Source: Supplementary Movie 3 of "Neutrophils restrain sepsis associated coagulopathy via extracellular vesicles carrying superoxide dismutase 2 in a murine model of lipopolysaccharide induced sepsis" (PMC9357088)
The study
The authors use mice injected with lipopolysaccharide (LPS, a bacterial endotoxin) as a model of sepsis, and test whether transferred neutrophils affect blood clotting, vessel function and survival.

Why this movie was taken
It is one of a set of liver blood-flow recordings comparing treatments. This mouse received only PBS (the control for neutrophil transfer), then a lethal dose of LPS (intraperitoneal), and was filmed about 1 h later. It is a single-panel two-photon intravital recording of the liver of a living, anaesthetised C57BL/6J mouse. Green is FITC-dextran, injected to label the blood vessels; red is injected red blood cells labelled with DiD, whose movement reports blood flow. The authors compare the area covered by red-cell trajectories with the total dextran-labelled vessel area. Red signal seems to build up on screen as accumulated trajectories, but the paper does not explain the display. Images were acquired at 30 frames per second; the movie has no printed clock, and its playback speed is not stated. Scale bar 100 µm.

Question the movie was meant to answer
In which parts of the liver vessel network do labelled red cells move after lethal LPS without neutrophil transfer, and how much of the network do they cover?

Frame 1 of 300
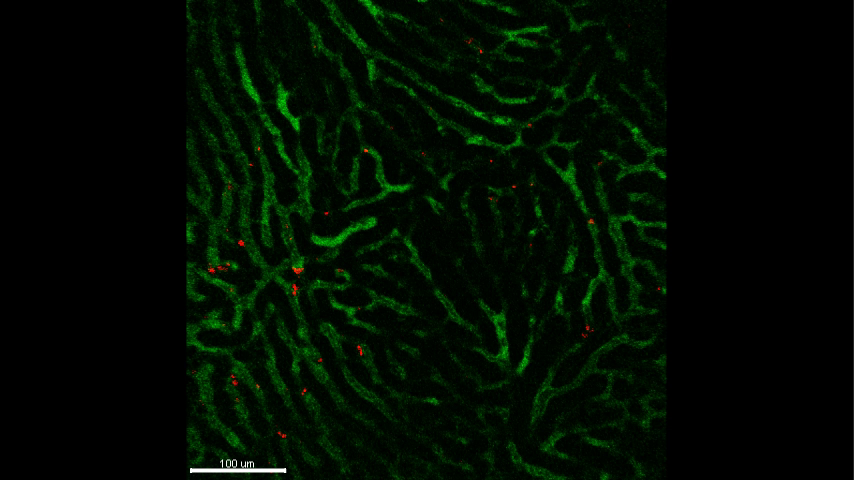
The liver's sinusoids, the capillaries between plates of hepatocytes, form the branching network here, filled by FITC-dextran in the plasma; the dark bands between them are mostly the unlabelled hepatocyte plates. Normally, portal and arterial blood enters at the lobule edge and percolates through the sinusoids to the central vein, bathing hepatocytes through a fenestrated endothelium. Sinusoids are about as wide as a blood cell, so swollen endothelium, adherent leukocytes, platelets or fibrin can easily plug them, and LPS is known to promote all of these. About an hour after lethal LPS, with no transferred neutrophils, the movie asks which sinusoids still carry red cells.

At this moment plasma label reaches much of the network, but this shows only that dextran arrived, not that blood is flowing now. Some short segments are brighter and end bluntly; they may hold stagnant, cell-poor plasma, or simply leave the optical plane. DiD-labelled red cells are scattered, with more and larger clusters where sinusoids converge on the left and few in the central and right-hand regions. They are only a tracer fraction of the blood, so an unmarked sinusoid is not necessarily blocked. One frame cannot separate moving from lodged cells; the coming trajectories should.

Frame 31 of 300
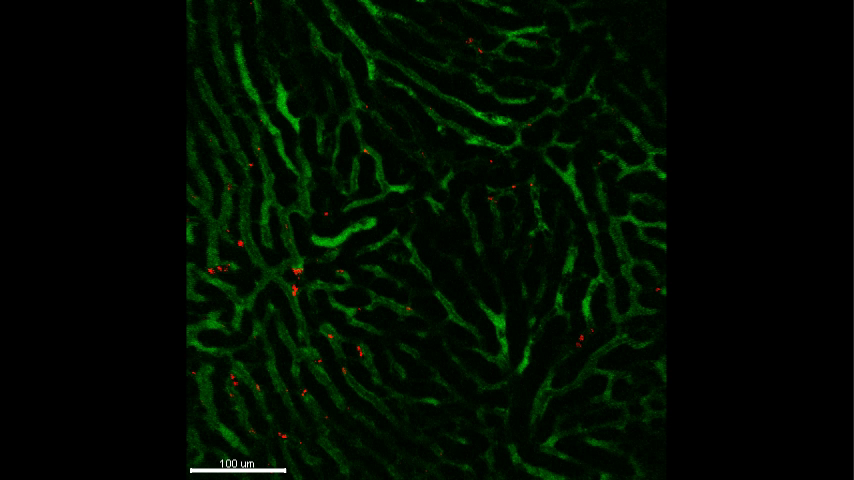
Flow is now separable from arrest: a few DiD-labelled red cells pass through, while many stay put. One cell runs down the long right-hand sinusoid toward the lower convergence, covering about 17, 24 and 31 µm in successive frames, and a cell then lies in the channel downstream; a second takes the same course in frames 7–10. This route is therefore open, and its direction is clear. New cells also appear in the elongated lower-left sinusoids. By contrast, the clusters at the left-hand junction and many single cells elsewhere hold position throughout, so they are probably lodged or adherent, though some could lie in phagocytes. The small group in the lower right creeps about 12 µm toward the convergence, suggesting loosely held cells under weak flow.

Some dextran-filled segments contain dark gaps, probably unlabelled blood cells. In the short, bright central sinusoid they keep their places, so its contents hardly move. In the patchily filled sinusoid right of centre the pattern changes almost completely, suggesting movement without DiD-labelled transit. Passing cells have left no lasting trails so far, so coverage cannot yet be judged. Whether LPS caused the arrest needs the comparison movies.

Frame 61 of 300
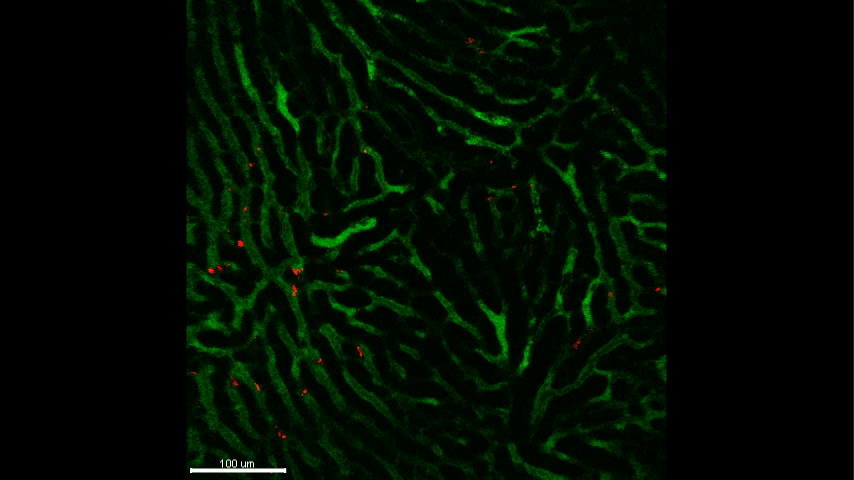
Red cells are still getting through, but along a limited set of routes and beside cells that have stopped. In the long left-hand sinusoids that converge on the junction, DiD-labelled cells appear briefly at changing positions; around frames 41–43 one shows up in the junction itself and then just below the lodged clusters. The clusters therefore narrow this junction at most and do not seal it. Cells again run down the long right-hand sinusoid and its parallel neighbour, both toward the convergence. Three cells in the lower-left sinusoids have moved on, so those paths drain.

In the vessel at the lower centre a labelled cell travels about 50 µm away from the dark channel over frames 36–47, pausing for about three frames on the way. Flow there is slow and uneven, perhaps because the driving pressure fluctuates or another cell briefly blocks the lumen.

The clusters, the pair near the top and the small central group all keep their places, which strengthens the case for arrest or adhesion. The lower-right group has drawn closer together but not left. The bright, blunt central sinusoid still shows no labelled cell, though with so few tracers that does not prove stasis. No trails have built up.

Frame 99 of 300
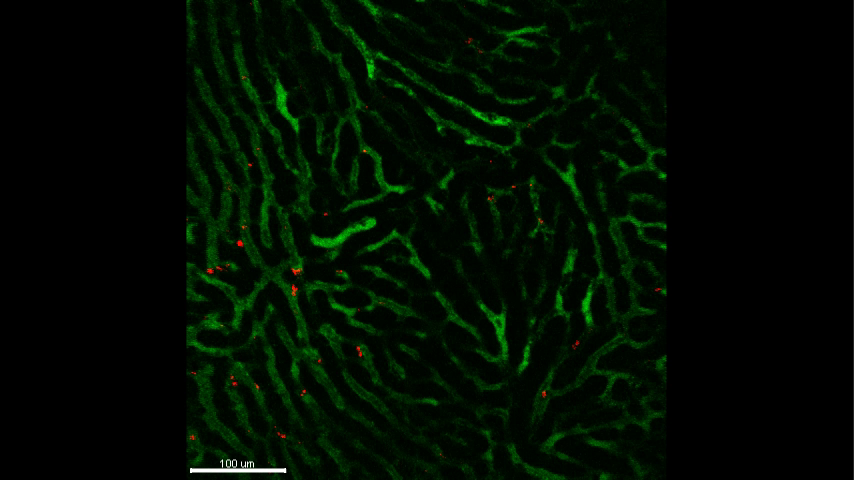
Perfusion remains uneven, and flow along the right-hand route falters. In the long right-hand sinusoid a DiD-labelled cell advances at about 8 µm per frame, against some 17–31 µm for earlier cells, almost stops at the fork around frames 77–80, then slides on at about 5 µm per frame. Instead of continuing to the lower convergence, it crosses a connecting segment into a side branch by frame 93. Dextran in these sinusoids also turns granular, as if unlabelled cells now move slowly enough to be resolved. Driving pressure or outflow resistance has probably changed locally; no cause is visible. A labelled cell nonetheless lies in the converging channel at the interval's end.

The long left-hand sinusoids stay busy, while their stationary cells and the larger clusters stay put. A cell also appears briefly in the bent sinusoid beyond a stationary one, so that arrested cell probably narrows the lumen without closing it.

Right of centre, a labelled cell enters the patchily filled sinusoid around frame 80 and creeps about 15 µm by frame 99, first along a side arm and then upward. It is slowed rather than caught, perhaps by packed blood cells or adherent leukocytes, neither labelled here. Without lasting trails, momentary cell counts understate the perfused area.

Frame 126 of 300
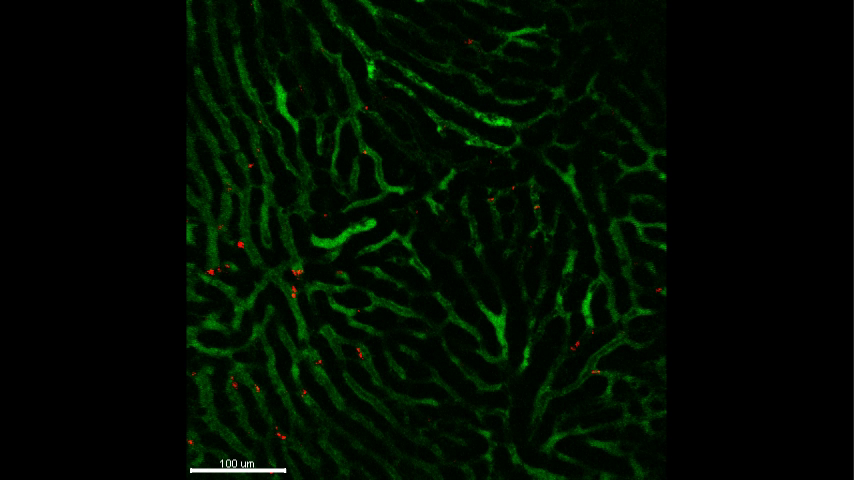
Flow in this liver now spans a range of speeds, rather than just moving or stopped. The labelled red cell right of centre creeps steadily onward, in the same upward direction, along its patchily filled sinusoid, covering about 16 µm, or two to three red-cell diameters, over the interval (about 0.6 µm per frame). Many other cells appear and clear within a frame or two. The slow progress suggests high resistance or weak driving pressure there, perhaps from a column of unlabelled blood cells; leukocyte or fibrin obstruction is possible but unseen.

The left-hand sinusoids still carry brief visitors, including one beside the stationary cell above the junction, while the junction clusters hold their places. The right-hand route carries almost no labelled cell until about frame 120, when one reappears near the foot of the parallel sinusoid; later another occupies a branch feeding the lower-right converging channel. The route is thus quiet but not closed, although sparse labelling could also leave such a gap.

In the bright central sinusoid the dark gaps at one end stay fixed, but another starts to creep inward from the opposite end at well under 1 µm per frame. This argues against complete stasis, though no labelled cell crosses it. Still no trails accumulate.

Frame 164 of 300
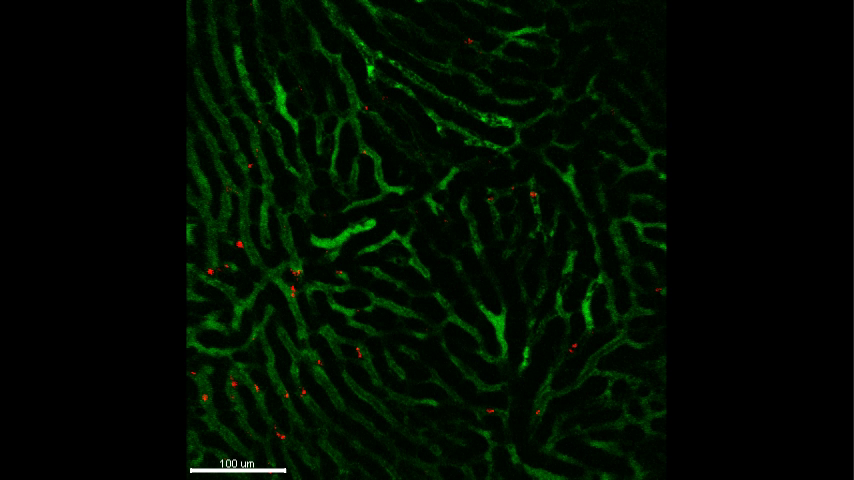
Red cells keep reusing the same open routes while the arrested population stays in place, but the slow paths are not steady. In the long left-hand sinusoids, DiD-labelled cells appear at new positions and clear between sampled frames, and the junction clusters do not loosen. In the vessel at the lower centre, a labelled cell now runs toward the dark channel over frames 136–139, the reverse of the cell followed there in frames 36–47. Flow in this vessel has therefore changed direction, perhaps because pressures at its two ends are nearly balanced.

Around the lower-right convergence, three cells appear together and then vanish, and a single cell later occupies the channel. Such convergence suggests drainage toward a central venule, though no vessel type is marked. Right of centre, the creeping cell continues the same way for about another 14 µm, but at nearer 0.4 µm per frame than the earlier 0.6, so sustained flow there is weakening.

In the long upper sinusoid, dark gaps, probably unlabelled blood cells, travel toward its upper end, at about 7 µm per frame before slowing to about 4. Earlier its dextran looked smooth, probably because faster cells blurred together. Some perfusion therefore escapes the DiD tracer, and there is still no accumulated trail map to measure coverage.

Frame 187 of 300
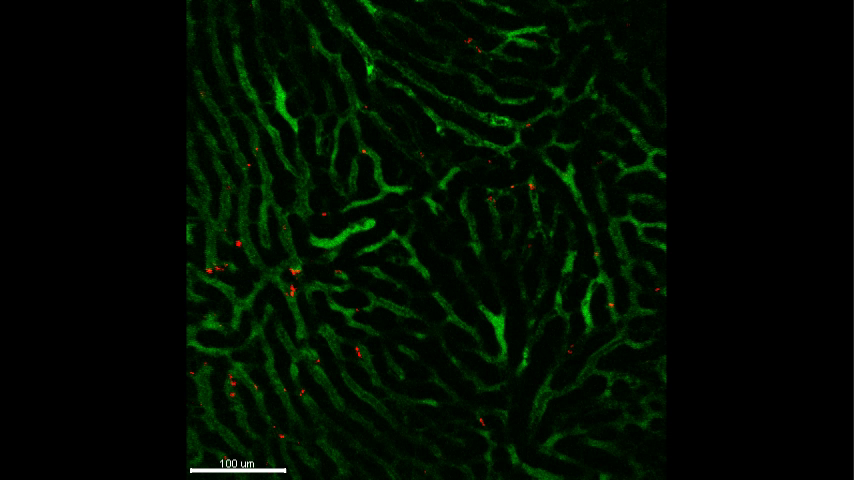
Slow flow weakens further in the centre and top of the field, while other routes still pass labelled cells. At the left-hand junction a DiD-labelled cell is followed through the whole constriction: it leaves the junction, squeezes beside the lower lodged cluster and continues down the outlet, about 65 µm over frames 168–178. The cluster does not move, so it narrows this outlet without closing it. The passage takes about 6 µm per frame, against roughly 16 for a cell in frames 41–43, so this outlet is also slower. The lower-left sinusoids lose some cells while others remain, and the long right-hand sinusoid and its branch again carry labelled cells, so tracer still reaches both sides.

Right of centre, the creeping cell advances only about another 8 µm, at much the same low pace as in the previous interval, while arrested cells shift far less. In the long upper sinusoid the dark gaps slow from about 2 to 1.4 µm per frame, still toward its upper end. Both movements are directed away from the lower convergence, so these sinusoids may be supplied or drained through side connections; falling pressure or rising resistance could slow them.

Some faint cells have brightened in place, probably through a small focal shift rather than new arrest. No trails have accumulated.

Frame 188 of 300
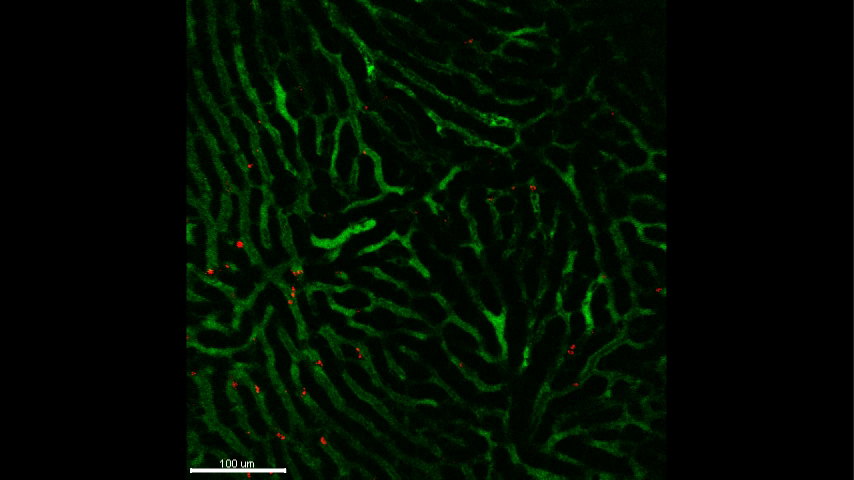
Within this single frame, most of the arrested population holds its place while a few fast red cells change position. The left-hand junction clusters, the lower-right group and the cells at the top of the patchily filled sinusoid right of centre shift only slightly, along with the surrounding tissue, so one frame cannot show the slow creep. Just below the lower junction cluster, however, a labelled cell advances about 7 µm down the outlet, so it is passing rather than lodged.

Against that background, DiD-labelled cells appear in a lower-left sinusoid and in a branch feeding the lower-right converging channel. In the long right-hand sinusoid, the two previous positions empty and a cell now sits at the fork. It is probably the cell seen just upstream: a move of about 25 µm toward the fork fits the direction and step size of earlier cells on this route.

Not every change is flow: a small depth shift, probably from breathing or heartbeat, reveals some sinusoids and dims others, so the loss of the lower-centre cell and of one of the upper pair need not mean release. Still no trails accumulate.

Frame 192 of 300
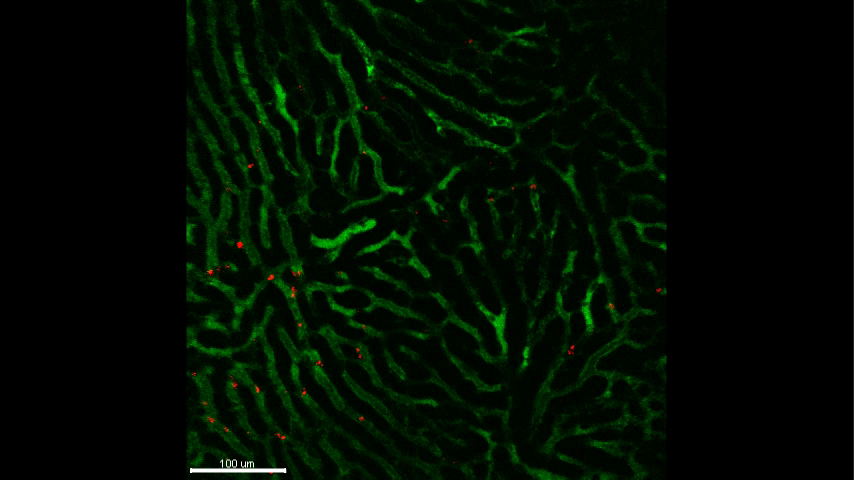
Several sinusoids deliver labelled red cells within these four frames, while the arrested cells do not clear. At the left-hand junction, the lowest cell of the clustered chain is a passing one: it moves on down the outlet by about 23 µm, at roughly 6 µm per frame, and lies well beyond the lodged clusters at the end. Another DiD-labelled cell reaches the junction only in the last frame. The junction therefore still passes blood, slowly and past cells that do not release.

At the lower left, three labelled cells appear almost together along one sinusoid, about 20 µm apart, while an isolated cell in a neighbouring sinusoid was gone after one frame. Red cells may be arriving in brief groups, though chance labelling could produce this too. On the right, the cell at the fork moves about 34 µm onward by the next frame and is then lost; the cell in the same branch at the end is a later follower. That route is thus several times faster than the junction outlet.

The stationary cells briefly shift with the vessel walls and return, so this is tissue motion, not release. The bright central sinusoid still shows no labelled transit, and no trails accumulate.

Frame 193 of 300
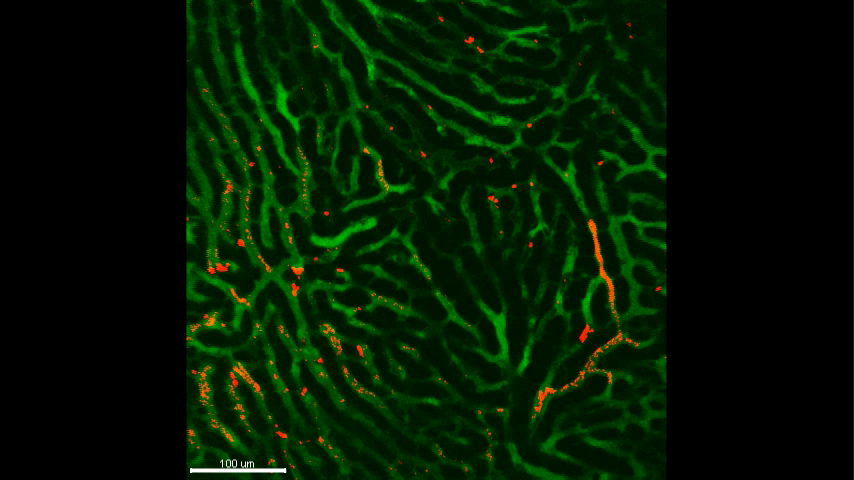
The liver's red-cell traffic is now shown as a path map: DiD-labelled tracks fill whole sinusoids at once, too abruptly for blood cells to have arrived in one frame, so the display has switched to accumulated positions.

The map appears to cover only the start of the recording. It contains nearly every passing cell from about the first ten live frames and far fewer of the later ones, and the lower-right group's streak runs from its first position over only the early part of its drift. The tracks are also fuller than those live frames alone would give, so the live display probably skips acquired images; paces per live frame cannot be turned into seconds.

Coverage is patchy. The densest path runs down the long right-hand sinusoid, with side branches, into the lower-right converging channel, matching the two cells that ran that way in the opening frames. Dotted tracks line many left-hand and lower-left sinusoids, probably from fast cells caught at intervals. Much of the upper and central network contains dextran but only isolated spots, and the bright blunt sinusoid has no track. With so short a sample and sparse tracer, that does not mean those sinusoids are closed. Compact spots persist where cells had lodged, including near the junction.

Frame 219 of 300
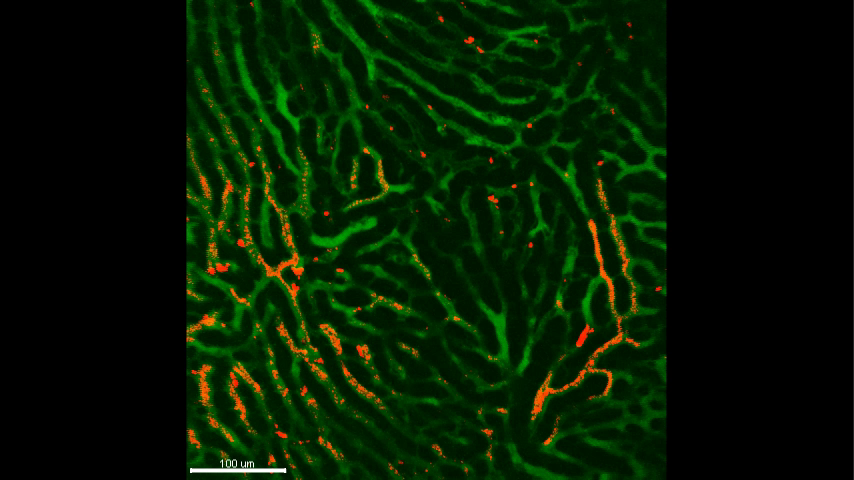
A longer sample of the same recording joins the perfused segments into continuous routes. This second map takes in nearly all passing cells from about the first thirty live frames, and the lower-right streak now reaches where that creeping group lay at about that time. The gain therefore shows more passages counted, not vessels newly opened.

At the left-hand junction, tracks now run in from two upstream sinusoids, meet, and continue as a narrow line past the lodged clusters. The arrested cells do not seal it, as the cells followed there live also showed. The junction's lower-left arm still has dextran but almost no track, so red cells seem to favour one outlet, perhaps because its resistance is lower.

On the right, a second sinusoid parallel to the dense one is now traced into the same converging channel, and a looping side branch fills in. The bent sinusoid gains tracks in its lower arm.

The upper and much of the central network still carry mostly isolated spots, and the bright blunt sinusoid none, so the unevenness persists despite more sampling. The map stands still between these two images, so its rate of change says nothing about flow.

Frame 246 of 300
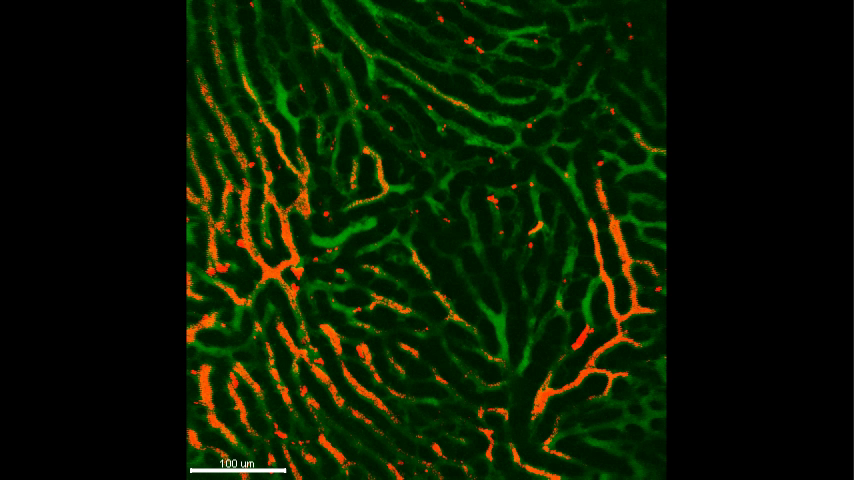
Red-cell traffic is wider than the earlier maps implied, though still concentrated in certain routes. This third map includes nearly all passing cells from about the first half of the live frames. Most DiD-labelled growth thickens paths already marked: the left-hand junction and its two upstream sinusoids are now nearly solid, as is the second of the parallel right-hand sinusoids, so repeated passages are filling these lumens. A long upper-left sinusoid that previously held only dextran is now traced into this network, and part of the long upper sinusoid gains a thin track, fitting sparse labelled traffic there. The junction's lower-left arm is now dotted too, so my suggestion of a strongly favoured single outlet is weaker.

Near the lower-right convergence, new tracks from both sides stop around a dark channel, perhaps a venule out of the plane. Right of centre, a short new track matches the creeping cell's entry along the side arm, from about frame 80 to the mid-90s.

The bright blunt sinusoid and much of the upper and central network remain unmarked or spotted. Because the map sums only part of the recording and only labelled cells, it is a minimum estimate of perfusion; it does not show these sinusoids reopening.

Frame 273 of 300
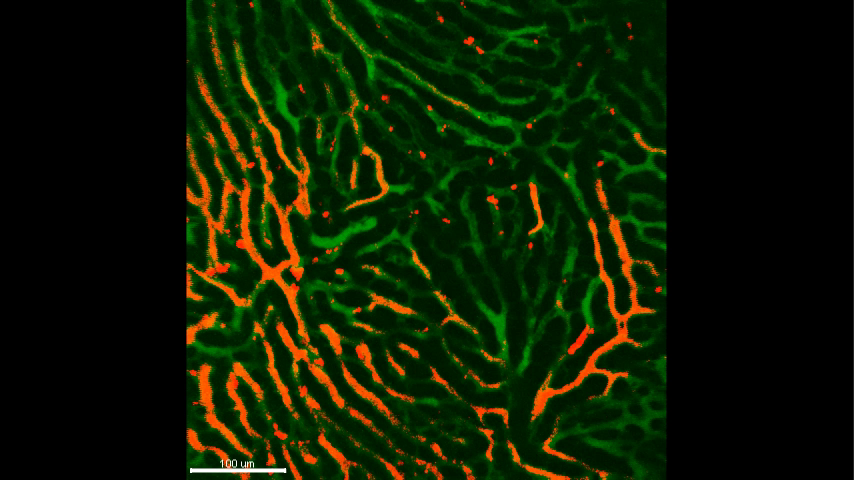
Repeated red-cell passage mainly fills in routes already known to be perfused, and it also links some of them up. This map now contains nearly every passing cell of the whole live recording. The lower-right outlet of the left-hand junction is now almost solid beside its lodged clusters, many lower-left sinusoids are nearly continuous, and more tracks approach the dark channel at the lower convergence. The long upper sinusoid is now traced further toward its upper end.

Right of centre, the short track has become a smooth path about 50 µm long. It retraces the creeping cell's full live course, from its entry at about frame 80 along the side arm and then upward to frame 192. Such slow movement leaves overlapping positions, whereas fast cells leave dots. The added length is the second half of the recording entering the sum at once, so track growth cannot be read as speed.

Much of the upper and central network keeps only isolated spots, probably arrested cells, and the bright blunt sinusoid remains untracked. With the whole recording included, this patchiness looks less like chance, but live dark gaps did move through the long upper sinusoid, so a thin or missing red-cell track does not always mean no flow.

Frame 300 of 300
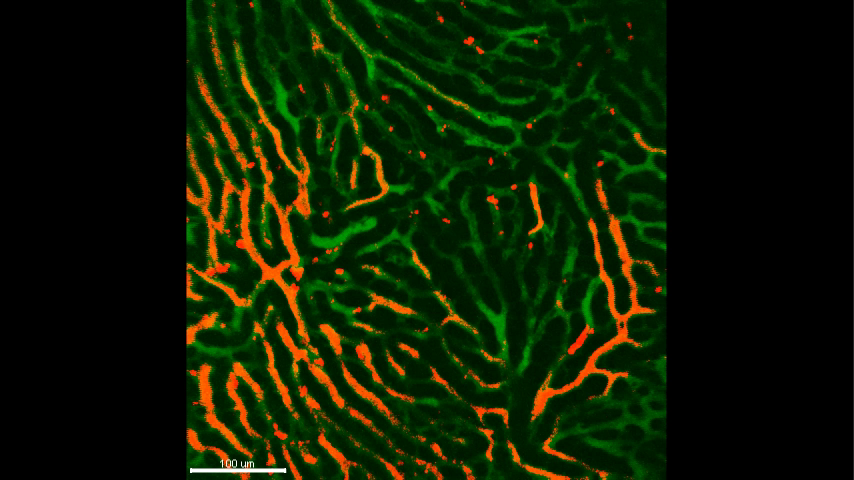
The red-cell map does not change over this interval: no DiD-labelled track lengthens, and even the dextran pattern is identical. The accumulated map is therefore probably being held as a final summary, and the lack of change does not mean that flow has stopped.

In this field, red cells travelled mainly through the left and lower-left sinusoids and the right-hand route, many of whose tracks run toward the dark channel at the lower convergence. Much of the upper and central network, including the bright blunt sinusoid, holds dextran with few or no tracks, so plasma label reached more of the network than the tracked red cells did. Compact spots probably mark arrested cells, which count as labelled area without showing flow. Partial plugging and low driving pressure could both produce this patchiness, but neither leukocytes, platelets nor fibrin are labelled, and attributing it to LPS needs the comparison movies.

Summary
Blood percolates through the liver's sinusoids between hepatocyte plates, and dextran shows where plasma has reached. In the live frames (1–192), DiD-labelled red cells behaved in three ways. Some crossed open routes quickly: cells ran down the right-hand sinusoid toward the lower convergence at about 17–31 µm per frame (frames 1–4). Others stayed lodged, including clusters at the left-hand junction that passing cells slipped beside (frames 168–178). A few crept: one right of centre moved about 50 µm between frames 80 and 192, slowing from about 0.75 to 0.3 µm per frame. Flow was also unsteady. The right-hand route faltered around frames 71–93, and dark gaps in the long upper sinusoid slowed from about 7 to 1.4 µm per frame (frames 126–187).

From frame 193 the display holds four still path maps, summing roughly the first 10, 30, 95 and all 192 live frames. Their growth is longer sampling, not vessels reopening. They hold more positions than the live frames, so the live display probably skips acquired images and these paces cannot be converted to seconds. Plugging and weak driving pressure could each explain the uneven traffic, but neither cause is visible.

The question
The movie largely answers where labelled cells moved. They used the left-hand and lower-left sinusoids, the paired right-hand sinusoids, and routes approaching the dark channel at the lower convergence. Much of the upper and central network holds dextran but only spots or short tracks. At frame 300, tracks cover roughly 35–38% of the dextran-filled area, or 25–50% depending on where the vessel edge is set: about 60% on the left and lower left, about 5% in the upper right.

With the same measure, companion movies give about 66–70% after PBS alone, 63–67% after LPS with LPS-primed neutrophils, and 60–63% after LPS with argatroban. Coverage is therefore lowest here, but this is one recording per treatment, and this one also has the fewest passing labelled cells per frame, which lowers coverage by itself. Unlabelled cells move where few tracks form, so the map is a minimum; lodged cells add area without flow.

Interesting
1. Flow changes pace and direction locally. A cell in the lower-centre vessel moved away from the dark channel (frames 36–47), and another moved back toward it (frames 136–139). The reversal is clear, its cause unknown; nearly balanced pressures or intermittent plugging are possible. Denser red-cell labelling with portal pressure recording and vein markers would test this.

2. The bright, blunt central sinusoid never gains a track. Dark gaps at one end stay fixed, but another, probably an unlabelled cell, creeps in from the other end at about 0.4 µm per frame (frames 111–171) and then stalls. It probably holds slow plasma behind a partial plug; confidence is moderate. Photobleaching its dextran would measure exchange, and platelet, fibrin and neutrophil labels would seek a plug. In septic rats, platelets stick in sinusoids at 1 h, before leukocytes (PMC1550823).

3. Arrested red cells are not special to this treatment: the companion mouse given PBS alone shows an even larger area of stationary label. Some spots could therefore be cells damaged by labelling or held by Kupffer cells rather than trapped by LPS. Their arrest is secure, its mechanism unknown. Kupffer-cell and endothelial labels, with and without LPS, would distinguish these.

